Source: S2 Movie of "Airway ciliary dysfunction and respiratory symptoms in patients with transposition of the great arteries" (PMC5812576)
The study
The authors recruited patients with isolated transposition of the great arteries (TGA), a congenital heart defect, without visceral organ laterality defects. They examined the motion of airway cilia, measured nasal nitric oxide, recorded respiratory symptoms and sequenced exomes.

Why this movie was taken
It is one of the example recordings from the ciliary motion analysis. It shows nasal epithelia from one TGA patient (7286); a separate movie shows a healthy control. Nasal tissue was collected by curettage of the inferior nasal turbinate with a Rhino-Probe and filmed by video-microscopy. Ciliary motion was scored by investigators blinded to clinical status. The movie is a single greyscale panel of 500 frames, with no fluorescent marker apparent. The paper does not say whether this clip is the original scrape or tissue after reciliation in culture, though original scrape is likely. A white scale bar is drawn at lower right, but its length is not given here. Frame rate, real duration and the patient's genotype are also not given.

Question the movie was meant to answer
How do the cilia on this patient's nasal epithelial cells move, if at all, and is the motion alike across the field?

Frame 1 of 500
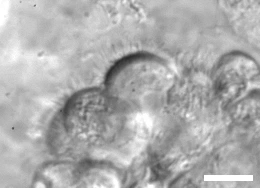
This is a scraped clump of nasal epithelium, whose multiciliated cells normally sweep mucus toward the throat. Each such cell carries a couple of hundred motile cilia on its apical face. In each cilium, ATP-driven dynein arms slide the nine outer microtubule doublets past one another, and the central pair and radial spokes help turn that sliding into a planar bend: a fast power stroke, then a curled recovery stroke. Neighbouring cilia normally beat in a shared direction and slightly out of phase, as a metachronal wave. Embryonic node cilia use many of the same motor parts to set left-right asymmetry, which also guides heart looping, so airway cilia offer an accessible test of whether a motility defect accompanies this patient's TGA.

Here the cells still bear cilia: fine, hair-like projections fringe the two bulging cells at the free edge, and a denser tuft probably stands in the cleft to their right. Defects that leave no cilia at all are therefore unlikely in these cells. The smooth, swollen domes suggest that cells have rounded up or blebbed after losing their neighbours and basal attachment, which could itself disturb beating. One still frame cannot separate beating cilia from immotile ones; beat, amplitude and coordination must come from later frames.

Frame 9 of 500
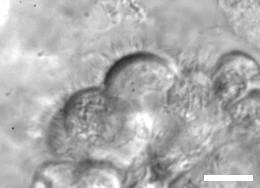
At least some of these cilia are motile. Over eight frames the projections around the left dome and in the notch between the two domes change angle and sharpness: those standing straight and distinct at first become shorter and blurred, then reappear in a different lean. The cell bodies and their internal granules hold still, so the cilia are bending rather than riding on a drifting cell. Active dynein sliding is the likely cause, which argues against complete loss of motor function in these cells, although fluid pushed by neighbours could passively sway some cilia.

The tuft in the cleft also shifts its lean, while the short cilia on the crown of the upper dome keep a more nearly upright posture. That hints at uneven motion, but cilia beating toward or away from the viewer would also look still. I cannot yet make out a full power and recovery stroke or a travelling metachronal wave, and without a frame rate beat frequency is unknown.

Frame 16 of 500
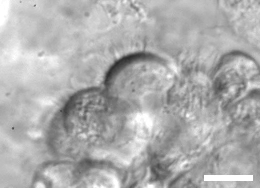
The cilia of the left dome are bending along their length, which strengthens the case for working dynein motors. Near the notch, fine shafts that stand fairly straight around frame 13 give way over the next three frames to a low, curved outline. Cilia on the outer shoulder meanwhile go from one distinct, outward-pointing shaft to shorter, slanted streaks. A curved shaft fits dynein sliding doublets on one side of the axoneme, whereas fluid drag alone would more likely tilt a passive cilium. I cannot tell whether this is a power or a recovery stroke, or whether the notch and shoulder move as one wave.

The upper dome's crown is not fully still: a dark upright spike sharpens there, probably cilia aligning or swinging into focus, with little sideways sweep. In the cleft tuft, the cilia nearest the upper dome end much as they began, but those on the far side have changed posture, so this tuft is beating too and its members are not all in the same phase. The motion therefore still looks uneven, but stiffness is unproven.

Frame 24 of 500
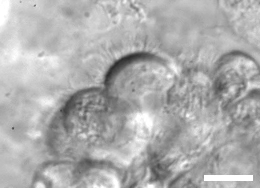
The cilia of the upper dome are motile as well, but they do not all sweep alike. The dark crown spike is already at its most distinct around frames 15–17 and then simply stands, leaning slightly. Slender shafts sharpen afterwards on the flank facing the notch, around frames 20–21 and again by 25, to form a fan of nearly straight, outward-pointing cilia. On the far side of the crown, a shaft separates from the spike's base around frame 20 and swings quickly down toward the cleft. That fast, one-way excursion looks like a single stroke, though I cannot say whether it is power or recovery.

Neighbouring flank cilia straighten within a few frames of one another, which suggests a locally shared phase, probably through hydrodynamic coupling. Because the crown spike sharpens before the flank, and the flank before the far-side swing is complete, I see no orderly metachronal wave running over the dome.

The left dome's cilia meanwhile keep a low, curved posture, and the cleft tuft loses some of its sharp, curved shafts. The patches are therefore in different phases, which fits either normal phase lag or poor coordination between rounded, detached cells. Repeated cycles are needed to tell these apart.

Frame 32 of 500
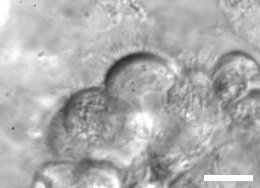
The cilia in the notch go through another brief excursion, which suggests repeated beating rather than a single deflection. Two or so nearly straight shafts become distinct there around frame 28, pointing away from the upper dome, then fade within about three frames to leave a low, blurred edge. Straight shafts also stood near here around frame 13, but a beating cilium passes through a similar upright position once in each stroke, so these two sightings may be half a cycle apart and do not set the period. Such a short-lived straight posture fits dynein-driven bending, but a shaft crossing the focal plane would also appear and vanish.

The upper dome's fan loses definition on its notch-facing flank, while short, dark shafts persist between that flank and the crown. On the crown's far side, the shaft that was swinging toward the cleft completes its sweep by about frame 28 and is lost from view. The cleft tuft regains some distinct shafts. Neighbouring patches therefore keep passing through different postures, with no clear wave travelling between domes; the rounded cell surfaces may themselves have misaligned their beat planes.

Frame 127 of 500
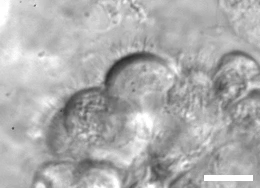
The ciliated cells keep beating almost 100 frames on, so the motors evidently still have ATP and this is sustained activity rather than a brief twitch after scraping. The domes keep their shape and their internal granules stay in place, so rounding has not visibly progressed.

The left dome now shows a true rhythm: its cilia, on the edge beside the notch and within the notch itself, return to similar postures about every 30–31 frames. On its shoulder, cilia rise into distinct outward-pointing shafts around frames 108–111, blur by 115, and a few short shafts stand nearby again at 127. This regular bending and re-straightening fits dynein-driven beating.

The upper dome's crown keeps several upright, dark shafts through much of this interval, with little sideways sweep and only a weak, slower rhythm. Its far side behaves differently, with shafts swinging quickly toward the cleft near frames 48, 75, 101 and 127, about every 26 frames. The crown cilia may have a restricted stroke, or a beat plane pointing toward the viewer. I see no wave shared by the two domes, but detachment and rounding could explain that without an inherited defect.

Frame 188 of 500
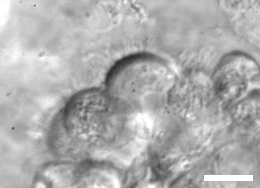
The ciliated cells continue to beat in much the same state as 60 frames ago. The domes and their internal granules hold their places, so this is steady ciliary activity without visible loss of motility or further rounding.

On the left dome's shoulder, cilia bunch into a dark, low tuft around frames 157–161, extend as a distinct outward shaft at 169, then drop to short, slanted outlines by 173–180. The shoulder darkens again by 188, though less sharply, giving tentative support to a cycle near 30 frames. The extended posture is brief, as expected if dynein-driven bending quickly carries the cilium onward, but a shaft leaving the focal plane would also fade.

Cilia on the upper dome's notch-facing flank sharpen near 165 and again near 180, out of step with the shoulder, while the crown's shafts remain mostly upright. Motion thus still differs between patches, whether from faulty strokes or from beat planes tilted by rounding.

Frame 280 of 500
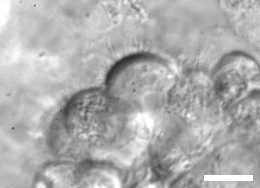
The ciliated cells are still beating in the same uneven pattern more than 90 frames later, with both domes and their granules in place, so neither the motors' energy supply nor cell shape has visibly failed. On the left dome's shoulder, cilia show as distinct shafts around frame 253, flatten into a low, blurred tuft by 257–261, then stand out again as fine, roughly parallel shafts at 265–268 before blurring once more. Each cilium probably crosses similar positions twice per cycle, once in the power stroke and once in recovery, so such 15-frame returns are most likely half cycles: over this whole interval the left dome's posture repeats every 31 frames or so.

Cilia on the upper dome's notch-facing flank repeat a little more slowly, about every 35 frames, so the two neighbouring patches drift in and out of step instead of holding a fixed lag. Neighbouring shoulder cilia share a lean at 265, suggesting local coupling, yet the crown's shafts stay mostly upright. Coordination therefore appears local, with no wave joining the domes; restricted strokes and tilted beat planes both remain possible.

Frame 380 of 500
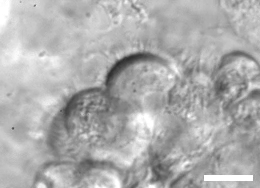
The ciliated cells keep beating 100 frames on, without visible loss of motility or further rounding: both domes and their granules hold their places. On the left dome, shafts stand nearly straight around frames 349–353, give way to low, slanted outlines by 361–368, and leave a short, dark shoulder tuft at 380. The same cilia thus pass through extended and bent postures, consistent with continued dynein-driven bending, and beside the notch this dome repeats its posture about every 32 frames.

Cilia on the upper dome's notch-facing flank are distinct at 349–353, blur by 357–361, and stand distinct again at 372. These two sightings, some 20 frames apart, are different parts of one cycle: the posture at 372 had last appeared at about 335, and before that near 301, a return of roughly 35 frames. The flank thus keeps its own, slightly slower rhythm beside the left dome. Neighbouring flank cilia share a lean, which supports local coupling, but the crown still shows mostly upright shafts and no wave joins the domes. Restricted strokes and tilted beat planes remain unresolved.

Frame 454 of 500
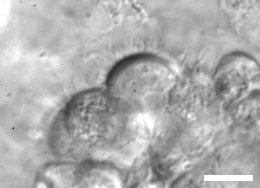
The ciliated cells remain motile in the same uneven way late in the recording. Both domes keep their outline and granules, so nothing suggests the motors are running short of ATP or that rounding has advanced.

Cilia beside the notch on the left dome stand as fine, pale shafts at frame 423, lie low and slanted by about 431–442, and rise again at 446–454. The whole patch resembles its frame 423 posture most closely again at about 453, a return of 30 frames that fits its rhythm so far. Cilia on the upper dome's notch-facing flank become long and straight at 435 and again at 450, but this does not mean that they beat faster: the 435 posture was last seen near 404, so the shafts at 450 more likely belong to the opposite stroke or to neighbouring cilia. Crown cilia still stand mostly upright, while the cleft tuft shows distinct, splayed shafts at 454.

The patches thus keep separate rhythms, each fairly regular on the left dome and flank. A subtle motor or regulatory defect could loosen their coordination, but so could misaligned beat planes on rounded, detached cells; this clip alone cannot separate them.

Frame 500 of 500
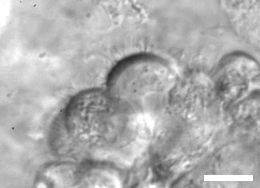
The cilia are still beating at the end of the clip, and the left dome still keeps its cycle. Beside the notch, cilia lean low at frame 469, blur by 473–477, rise through 481–488 as fine, gently curved shafts, then lean again by 492 and lie low at 500. The upright posture of about 453 is matched best at 487, and the lean of 469 again by about 500, so the patch returns every 31–34 frames, perhaps slightly more slowly than before.

Flank cilia on the upper dome stand long and straight from about 477 to 485, curve at 488 and straighten by 492–496, then lose definition at 500. Two straight postures so close together fit the two strokes of one slow cycle better than a faster beat, though different shafts may be involved. On the crown's far side, another quick swing toward the cleft runs from about 478 to 482, while the crown itself stays upright.

Overall, the motors work and bending is sustained, but rhythm is shared only locally. Whether the uneven, partly upright motion reflects a subtle ciliary defect or damage remains open: sampling itself injures nasal epithelium, and secondary dyskinesia is frequent even in healthy people (PMC3934921).

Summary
Multiciliated nasal cells move mucus when dynein arms slide microtubule doublets and each cilium turns that sliding into a bend. The scraped cells here have rounded into smooth domes and still carry cilia. The cilia were moving by frame 9 and remained active through frame 500, so the motors stayed supplied with ATP. Apart from a slight drift of the clump, domes and granules barely changed, so the bending is ciliary. Left-dome cilia swept back and forth with a steady cycle of about 31–32 frames, lengthening slightly toward the end (423, 453, 487), and cilia deep in the notch kept a similar rhythm of about 30. The upper dome's notch-facing flank repeated about every 35 frames (301, 335, 372). Its crown cilia often stood upright and moved sideways at about one third of the left dome's speed, with only a weak, slow rhythm. On the crown's far side, shafts swung quickly toward the cleft about every 26 frames. The cleft tuft was among the most active patches and mixed rhythms near 18–22 and 30 frames. The slanting streaks in the notch kymograph show this sustained motion; their uneven spacing fits several cilia, each passing the same line in both strokes.

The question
The movie answers most of this. The patient's cilia clearly move, from frames 1–32 through 469–500, so complete immotility is excluded for the resolved cilia. The motion is not alike across the field: neighbouring patches beat with different periods and sweep by different amounts, and no wave visibly joins the domes. The healthy control shows the contrast, since four stretches along its flat edge all repeat every 33–35 frames. The motion is therefore asynchronous between patches and possibly reduced in stroke at the crown. Whether this is inherited remains open. The control is an intact strip, whereas rounding here may have tilted beat planes; healthy children's samples also contain dyskinetic areas on roughly a fifth of edges (PMC7545929). Without a frame rate, beat frequency is unknown, full power and recovery strokes were not resolved, and one clip cannot link the motion to TGA.

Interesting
1. Crown cilia repeatedly show dark, upright shafts (frames 24, 127, 500), while cilia on both sides of them sweep. Their bending may be restricted, or they may beat toward the viewer. The low sideways sweep is fairly certain, the cause is not. High-speed filming from above and from the side, followed by electron microscopy of the axonemes, could separate these.

2. The left dome holds one period, but the upper dome's flank, about 10% slower, and the cleft do not share it. In Volvox, flagella coupled only by fluid can lock when close despite frequency differences of up to about 10%, and lose that lock beyond a couple of flagellar lengths (PMC4113993). Separated domes may likewise be too far apart or too misaligned to lock. I am confident of the left dome's rhythm, and less so of the exact flank and cleft periods. Phase mapping in flat, intact sheets, with basal-foot orientation measured, would test this.

3. Cilia keep beating around smooth, swollen domes. The apical membrane may have blebbed while axonemes and ATP supply survived, although some cilia could belong to cells behind. I am confident of the beating, less so of its anchorage. Membrane and basal-body labels with three-dimensional imaging would show this, and reciliated cultures would test whether the unevenness persists without scraping damage.

